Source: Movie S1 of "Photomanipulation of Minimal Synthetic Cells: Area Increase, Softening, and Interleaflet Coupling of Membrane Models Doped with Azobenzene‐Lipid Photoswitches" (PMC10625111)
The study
The authors make cell-free model membranes, including giant unilamellar vesicles (GUVs), from the ordinary lipid POPC and/or azo-PC, a phosphatidylcholine with an azobenzene in one tail. UV light (365 nm) switches azo-PC from trans to cis; blue light switches it back. They study how switching affects the membranes.

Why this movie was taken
It is part of the basic description of how vesicles respond to light. The GUVs are 100 mol% azo-PC, with no POPC and no cells. The membrane is labelled with 0.1 mol% Atto-647N-DOPE, a fluorescent lipid (red). Single panel, scanning confocal cross-sections, about one image every 1.3 s; the printed clock runs from 0.00 to 27.20 s, counted from the start of acquisition. Frames with UV irradiation, from an external LED on the condenser, are marked "UV on". No scale bar is visible in the frames checked; the larger vesicle has an initial radius of about 20 µm. The smaller red objects nearby are not individually identified.

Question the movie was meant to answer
Does UV light change the vesicles, and if so, how and when?

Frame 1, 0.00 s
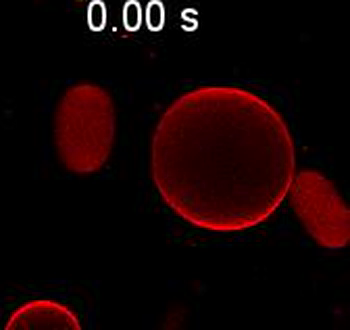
Each giant vesicle is a closed azo-PC bilayer around a water-filled lumen, with no cytoskeleton or proteins, so its shape depends on membrane area, enclosed volume, tension and bending stiffness. In the dark azo-PC is mostly trans, with a fairly straight azobenzene tail that packs closely with its neighbours; UV bends it into the cis form. In other azo-PC work, cis lipids occupy more area and make a thinner, softer membrane. Water and solutes cross too slowly to change the volume much within seconds, so new area should appear as slack: undulations, deformation or budding. The experiment asks whether and how fast that happens when every matrix lipid can switch.

No UV marker is shown, so the membrane is presumably still trans-rich. The large vesicle is intact, and Atto-647N-DOPE traces a smooth, nearly circular outline without visible undulations or buds, which suggests little excess area and enough tension to suppress large fluctuations. The brighter arcs at two opposite poles probably reflect dye orientation relative to the laser polarization, not lipid domains. A second vesicle is partly in view. The evenly filled oval objects, one apparently touching the large vesicle, could be vesicles cut near their caps or other lipid structures; this section cannot tell.

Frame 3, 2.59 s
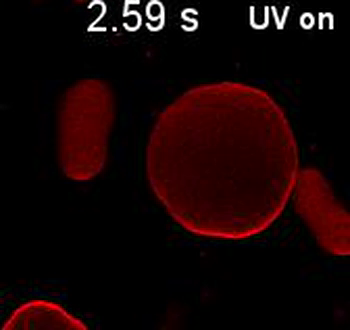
UV is converting trans azo-PC to the bulkier cis form, and the bilayers are gaining area faster than their lumens can gain volume, so tension drops and thermal energy and weak forces can deform them. By 1.29 s, the first frame marked UV on, the large vesicle's smooth circle already has flattened facets and blunt corners. By 2.59 s these have moved, as expected for large, slow undulations of a slack membrane, though line-by-line scanning can distort a moving contour. The neighbouring vesicle becomes peaked with flattened flanks, so the response is shared.

The large vesicle's section also widens by roughly 5–8%. Water entry is unlikely this quickly; the slack vesicle has probably changed shape, perhaps settling flatter, so this width does not give its area gain directly. The filled objects lengthen and narrow, one bending, which favours deformable lipid structures. Atto-647N-DOPE dims on much of the rim, possibly through dilution, reorientation or bleaching. No rupture or budding is visible.

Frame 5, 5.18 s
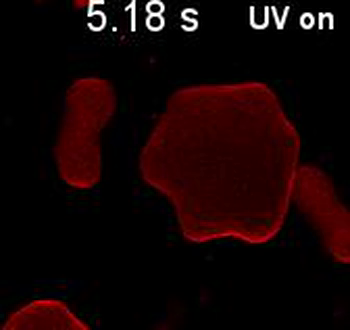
The large vesicle is starting to store its new membrane area as folds, because cis azo-PC is accumulating faster than the lumen can fill. At 3.88 s its outline is angular, with some sides barely curved inward. By 5.18 s the lower-left and bottom sides have become clear inward dents, roughly 2 µm deep, between rounded lobes. The section also keeps widening by about 3–4% over this interval while its contour lengthens by about 5%, so folding so far takes up only a small part of the visible change.

Several dents and corners deepen where they began, which makes scan distortion a minor factor and suggests growing deformation rather than only random flicker. Bending modes of this size relax over seconds in water, so the expanding membrane probably buckles before its lobes can merge into one smooth shape. Dents and lobes appear together, so they do not yet show which way the bilayer prefers to bend.

The neighbouring vesicle stays faceted, and a nearby filled object develops a waist, supporting a shared loss of tension. The large vesicle's outline shows no opening or detached bud.

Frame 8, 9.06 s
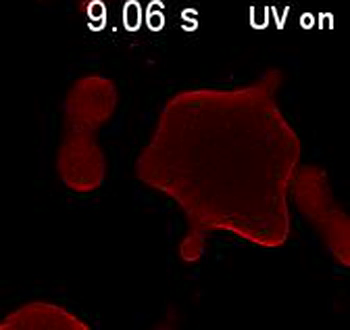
The large vesicle now turns slack membrane into outward buds, which hold much area around little volume. Its lower-left lobe sharpens by 6.47 s, becomes a blunt finger by 7.77 s and by 9.06 s ends in a round bud about 5 µm across on a narrower neck. The upper-right corner draws out into a tapered protrusion, while the sides between lobes sink inward.

The outward direction suggests that the outer leaflet has relatively more area, or that the bilayer prefers outward curvature, perhaps from the start, and only now has spare area to show it. Cis azo-PC forming equally in both leaflets would create slack but not choose a side; unequal switching, or different solutions inside and outside, could. In other vesicles budded by a photoswitch, added area together with outward spontaneous curvature explains the buds [PMC6096984].

The neck is still a stalk several micrometres wide carrying Atto-647N-DOPE signal, so the bud is probably attached, though one section cannot prove that its lumen is continuous. One filled object pinches into a dumbbell, consistent with a shared curvature preference, whereas the neighbouring vesicle's visible cap becomes smoother, so not every membrane buds here.

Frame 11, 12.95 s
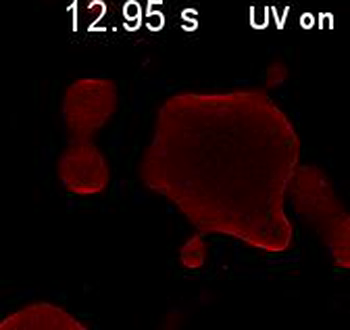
The large vesicle nearly closes the neck of its lower-left bud and then begins to reopen it. By 10.36 s the neck has shrunk from a broad stalk, 4–5 µm wide, to a faint bridge, leaving a bud about 6 µm across and 7–8 µm long almost cut off. A thin link is still faint at 11.65 s, but by 12.95 s it is brighter and about 2 µm wide, making the bud a teardrop with its tip toward the parent. The bud barely drifts, so a tether probably held it throughout; full fission would require the bilayer to break and reseal, and this section does not show that.

The upper-right protrusion also rounds into a bud, its link to the vesicle now hardly visible, perhaps partly out of focus. The lower-right corner swells into a rounded lobe as the side above it curves inward, but its base remains wide. The dumbbell's waist narrows too, strengthening the case for a shared outward curvature preference.

Meanwhile, the left lobe blunts and the main body changes only modestly. Area gain may therefore be slowing as azo-PC nears its UV steady state, leaving existing slack to rearrange. Strong UV brings other azo-PC membranes to that state within seconds [PMC11636378], but the dose here is not known.

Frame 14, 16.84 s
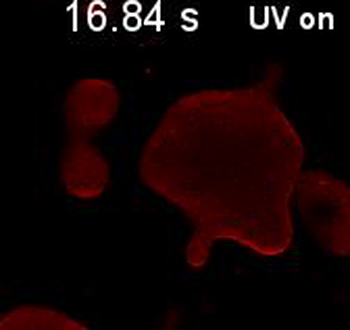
The large vesicle is relaxing rather than pinching off buds, even though UV stays on: its sharp folds merge into fewer, broader curves. The left lobe blends into a smooth bulge, and the lower-right lobe widens as the side above it becomes shallower. This is what bending stiffness does once new area stops arriving quickly, so it fits azo-PC nearing its UV steady state, although conversion is not measured here.

The lower-left bud's neck keeps widening over successive frames until the bud is a stubby finger open to the parent, and the upper-right bud regains a faint stalk. The nearly closed necks therefore did not lead to fission, though a neck tilting into focus could exaggerate the reopening. The outward curvature preference may be fading, perhaps as a slower-switching leaflet catches up with the other. Alternatively, the buds may have been short-lived buckles that merge as fluid in the lumen redistributes.

The right-hand neighbour becomes shorter and rounder and shows a dark centre, suggesting a hollow vesicle. The dumbbell keeps its waist, so relaxation is not uniform.

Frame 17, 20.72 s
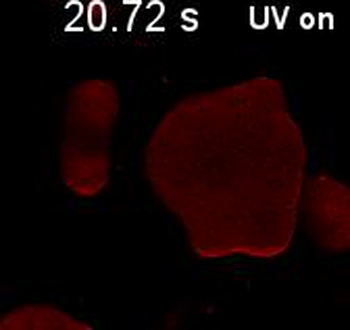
The large vesicle is drawing its buds back into the main body while UV stays on. The lower-left bud's neck widens at 18.13 s, the bud becomes a broad lobe by 19.42 s, and by 20.72 s it is one corner of a nearly flat base. The upper-right stalk opens into a cone, then a blunt corner. This smooth reopening makes a tilting neck unlikely and indicates that both buds shared the parent's bilayer and lumen.

Bending stiffness favours this once outward curvature is no longer preferred, possibly because both leaflets have reached similar cis levels. Equalizing by lipid flip-flop is a poor fit, since phosphatidylcholines take about an hour [PMC6096984], and a solute difference should persist unless the membrane leaks. Returning to trans is unlikely under UV, so the excess area has probably moved out of this section, perhaps into a flatter vesicle; the brighter, more uniform Atto-647N-DOPE haze inside fits membrane lying near focus. Corners and a shallow basal dent show that tension remains low.

The dumbbell's waist now widens as well, so relaxation reaches that object too. The right-hand neighbour's dark centre disappears, leaving its hollow structure uncertain.

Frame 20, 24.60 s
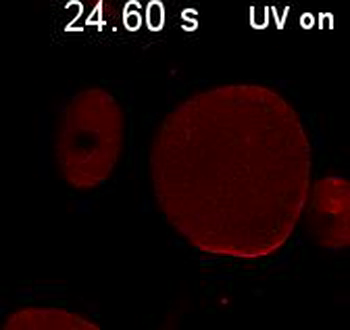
The large vesicle finishes rounding up while UV stays on, so its deformation was a transient response rather than a lasting shape of a cis-rich membrane. Its basal dent flattens and its corners blunt by 22.02 s, and the outline is nearly circular by 23.31 s. With little new area arriving, bending stiffness can smooth the remaining lobes. One side flattens again by 24.60 s, suggesting that some slack remains.

This need not mean that the bilayer lost its added area. The section is no wider than before, and Atto-647N-DOPE haze still fills it, so excess membrane probably lies above or below the plane in a flatter vesicle. Area could also sit in tubules or buds too small to resolve; lumen swelling cannot be excluded without the volume.

The former dumbbell shortens and widens into an oval with a small dark centre. This suggests a flattened vesicle with a central dimple, or a lumen entering focus, rather than a solid body. The right-hand neighbour meanwhile gains a bright internal patch, about twice as bright as the rest of it by 24.60 s, perhaps folded or inward-pushed membrane.

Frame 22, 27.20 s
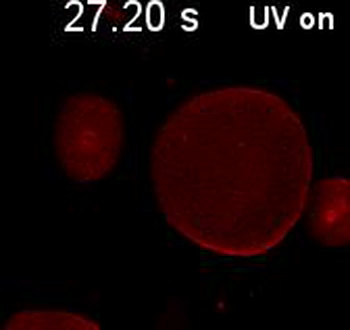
The large vesicle has settled into a rounded state under continuing UV, with only small changes in contour. Its flattened base rounds out by 25.90 s and is smoothly curved at 27.20 s, while slight corners remain. This fits a membrane near its UV steady state, with bending stiffness smoothing the slack that is left. The section stays about as wide as before, so nothing here suggests a return to trans; where the extra area sits remains unresolved.

The former dumbbell keeps rearranging. Its dark centre shrinks to a small, sharper-edged spot by 25.90 s, then gives way to a brighter Atto-647N-DOPE patch as the body becomes shorter and rounder. Probably a slack membrane dimple moved through the focal plane, or folded there; a focus shift could contribute. Such a rapid change makes a stable lumen in section less likely. The right-hand neighbour's bright internal patch brightens further, perhaps a membrane fold. No vesicle visibly ruptures.

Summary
Each giant vesicle is a closed azo-PC bilayer around water, with no proteins to shape it. UV bends trans azo-PC into the bulkier cis form. Membrane area should then grow faster than lumen volume, leaving slack that bending stiffness, spontaneous curvature and any leaflet imbalance can shape.

At 0.00 s the large vesicle was smooth and nearly circular. By 1.29 s, the first UV frame, it was faceted, and by 5.18 s it was lobed with inward dents. From 6.47 to 11.65 s, two protrusions became outward buds on thin necks while a neighbouring object became a dumbbell. One neck was nearly closed at 10.36 s but was refilling by 12.95 s. By about 21 s, still under UV, both buds had merged back into the parent, showing that they had stayed attached. The vesicle was nearly round by 23.31 s and remained so, with small fluctuations, to 27.20 s. Its section ended roughly 12–17% wider than at the start, with a dimmer Atto-647N-DOPE rim and more internal haze. No rupture was visible.

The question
Within the movie's limits, the answer is yes: the vesicles change under UV. The large vesicle deforms by 1.29 s, buds by about 9 s, retracts its buds by about 21 s and ends rounded and wider at 27.20 s. Neighbouring vesicles and objects also deform, to differing degrees.

The movie answers "if" and "when" fairly clearly, although it has only one frame before UV and no control of its own. The study's other movies help: a POPC vesicle in an electric field keeps its shape to within about 1% under UV (Movie S4), whereas 50 mol% azo-PC vesicles deform within a fraction of a second of UV (Movies S2 and S3). This links the response to azo-PC rather than to UV alone. The movie answers "how" only partly. The shapes at 1.29–12.95 s support excess area and low tension, but isomerization, total area, volume and stiffness are not measured. Blue light is not applied, so reversal by switching back to trans is untested.

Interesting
1. Buds form and then retract under constant UV. This recurs in the 50 mol% azo-PC vesicle of Movie S2, where buds form about 1 s after UV starts and most retract within about 8 s. The leaflets may have switched at different rates and then matched, or fast area growth may have made short-lived buckles that later merged. The retraction is clear; the cause is uncertain. Test by varying UV intensity and direction, and by matching the solutions inside and outside.

2. The large vesicle ends with a wider section. If its volume is fixed and the first section was equatorial, flattening into an oblate shape needs only about 3–4% more area, so width alone is a poor measure of area. Membranes with 50 mol% azo-PC gain about 18% [PMC11187966], which as a smooth oblate would be about 35% wider, so much of the new area may be hidden in undulations, folds or tubules. Swelling or a focal shift could also contribute. I am moderately confident in flattening. Test with fast z-stacks and a lumen dye to measure volume and leakage.

3. The smaller objects gain central dark or bright spots from about 15 s onward, as the buds reopen and retract. These could be inward dimples or tubules, meaning that preferred curvature has changed sign; azo-PC vesicles in a salt–sugar imbalance do store UV-made area in inward tubes [PMC11187966]. Confidence is low, because membrane moving through focus could look the same. Test with 3D super-resolution imaging and a dye in the outer solution, which should enter open invaginations.

